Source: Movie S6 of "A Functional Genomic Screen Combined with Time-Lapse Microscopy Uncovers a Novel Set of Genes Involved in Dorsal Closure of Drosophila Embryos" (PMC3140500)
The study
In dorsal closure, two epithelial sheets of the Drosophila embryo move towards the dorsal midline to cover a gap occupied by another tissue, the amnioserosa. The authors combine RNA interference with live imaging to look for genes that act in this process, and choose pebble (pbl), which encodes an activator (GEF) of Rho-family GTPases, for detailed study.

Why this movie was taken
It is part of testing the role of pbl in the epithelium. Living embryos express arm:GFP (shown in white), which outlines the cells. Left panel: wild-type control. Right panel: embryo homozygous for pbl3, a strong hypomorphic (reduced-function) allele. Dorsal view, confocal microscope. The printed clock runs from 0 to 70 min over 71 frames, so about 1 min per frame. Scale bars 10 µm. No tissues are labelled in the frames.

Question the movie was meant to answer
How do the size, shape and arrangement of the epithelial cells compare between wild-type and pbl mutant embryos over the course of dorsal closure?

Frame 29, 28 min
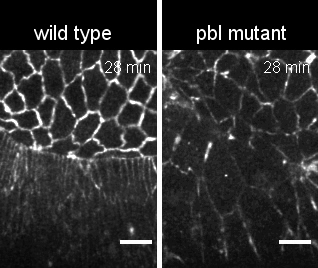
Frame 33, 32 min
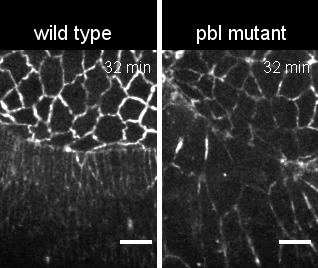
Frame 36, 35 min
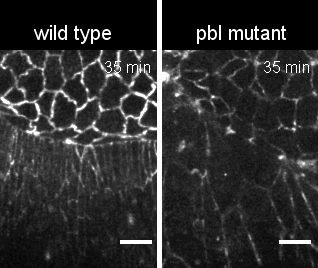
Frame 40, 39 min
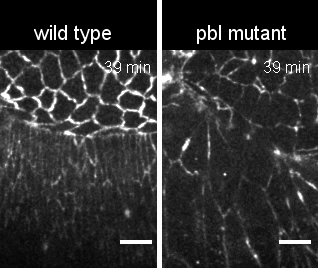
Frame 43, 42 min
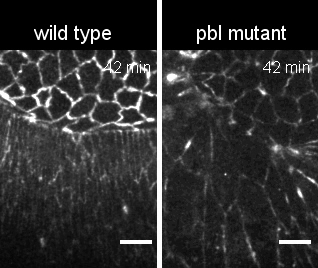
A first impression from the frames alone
Oversized epidermal cells bunch their dorsal ends into discrete foci. Seen: long contacts radiate from at least two points, with cells about 10 µm wide ventrally tapering to 2-3 µm dorsally, while the wild-type front is an even comb. Inference: failed cytokinesis explains broad cells but not why their tips gather at a few points. Local cable hot spots, segmental patterning, or too few cells sharing the tension are all possible. The focus spacing could be segmental, but one field cannot show that.

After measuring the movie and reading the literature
Oversized mutant cells gather tips into bunches
In one filmed fly embryo with reduced pebble function, the oversized skin cells at the edge of the closing gap draw their tips together at two points, at least one of them on the open edge, instead of forming the even comb of the normal embryo; the source paper pictures this without discussing it, and similar bunching is known from other mutants.

In normal dorsal closure the dorsal-most epidermal cells form an even comb along a smooth edge. In the single pbl3 embryo of Movie S6, two fans of contacts appear instead, from about frame 29; the single wild-type embryo has none.

What went against this comes first. An automatic convergence map failed to beat its shuffled null convincingly. Edge brightness in S4 did not separate mutant from wild type. Typical mutant contact spacing is 4-7 um, not 10, and no taper was measured. pbl RNAi in S3 shows no clear focus in the frames viewed.

What supports it: 14 of 15 contacts picked by eye pass within 2 um of one of two points, 21-26 um apart, though picking favours this. Without picking, contact tilt spans 18-23 degrees in wild type and at least 46 in the mutant at three of three times, which shows splay but not discreteness. The right bright cluster moves about 19 um dorsally over 45 frames, so it is not a focus flicker, although the tracker follows a cluster and not one junction.

One of the two foci, the right, clearly borders amnioserosa. The left may be where the sheets meet. Among five other movies, only S4 shows a comparable focus away from the corners; in S8 the fans meet where the sheets meet.

The source paper pictures this. Figure 9B is this movie, and Figure 9D and F show actin, outlines and microtubules converging at points in fixed pbl3 tissue. The text read describes large cells, an approximately wild-type final shape and cuticle hairs meeting at one point, and does not discuss open-edge foci.

The nearest paper is the 2L deficiency screen: pim mutants have large cells that bunch along the edge. In the sister screen, three rows mutants have large cells without bunching, and a deficiency removing tumbleweed has large cells and bunching near the canthus. The first reader was therefore right that size alone is not enough, but bunching is not unique to Pbl.

My best reading, uneven constriction along a weakened edge of too few cells, is inferred (about 0.55). Tension, myosin and size-matched tests are missing and cannot be run here. Segmental spacing is untested. What is left as new is small: an explicit description, in one live embryo, of a pictured example of a known defect.

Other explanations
1. Large or few cells alone. For: pim and Df(2R)37 embryos have large cells and bunch. Against: thr large-cell embryos do not, and those authors treat bunching as separate from size. Not testable here without a size-matched mutant. About 0.15.
2. Canthus or zippering geometry. For: the left focus (1 of 2) lies beside dense tissue where sheets may meet; S8 fans converge where sheets meet; the late pbl3 pattern is one rosette (Fig 11B). Against: the right focus has amnioserosa cells directly dorsal; S4 has a focus away from both corners. Left focus 0.4, right focus 0.1; overall 0.15.
3. Segmental placement. The test, a segment marker on foci, was not possible. For: Fig 9D foci roughly 11-31 um apart by eye, S6 21-26 um, one narrowed engrailed stripe in S7 (1 of 1). Against: irregular, changing spacing from two foci. About 0.12.
4. Focus, drift, bleaching or splicing artefact. Against: persistent over 45 frames, and foci seen with other stains in fixed tissue. About 0.03.

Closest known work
Nearest: PMC7642946 (opened). pim mutants: large lateral epidermal cells and DME cells bunching along the leading edge; Df(2L)10: sporadic bunches with A/P-elongated cells between. Same: large cells plus bunching. Differs: separase complex, not Pbl.
PMC6027880 (opened): Df(2R)37 (tum the candidate for its large cells) has large cells and bunching at the posterior canthus; thr large cells without bunching; Df(2R)61 both, bunching assigned to other genes.
PMC9553006 (opened): septate junction mutants have scalloped leading edges and, in severe cases, bunching.
PMC3140500 (source, opened): pictures the pbl foci.
PMC5344535, PMC7665897: search openings only.
Left as new: only the explicit description of open-edge foci in pbl3 and their spacing and movement in one embryo.

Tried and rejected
Automatic convergence map: mis-centred, near its shuffled null. S4 edge brightness: wild type equally peaky, poor fits. Row profiles as cell widths or taper: unreliable in dim rows, no taper shown. S7 threshold widths: control stripe fragments, one stripe per genotype. Cluster track as a single-junction track: it drifts within the cluster.

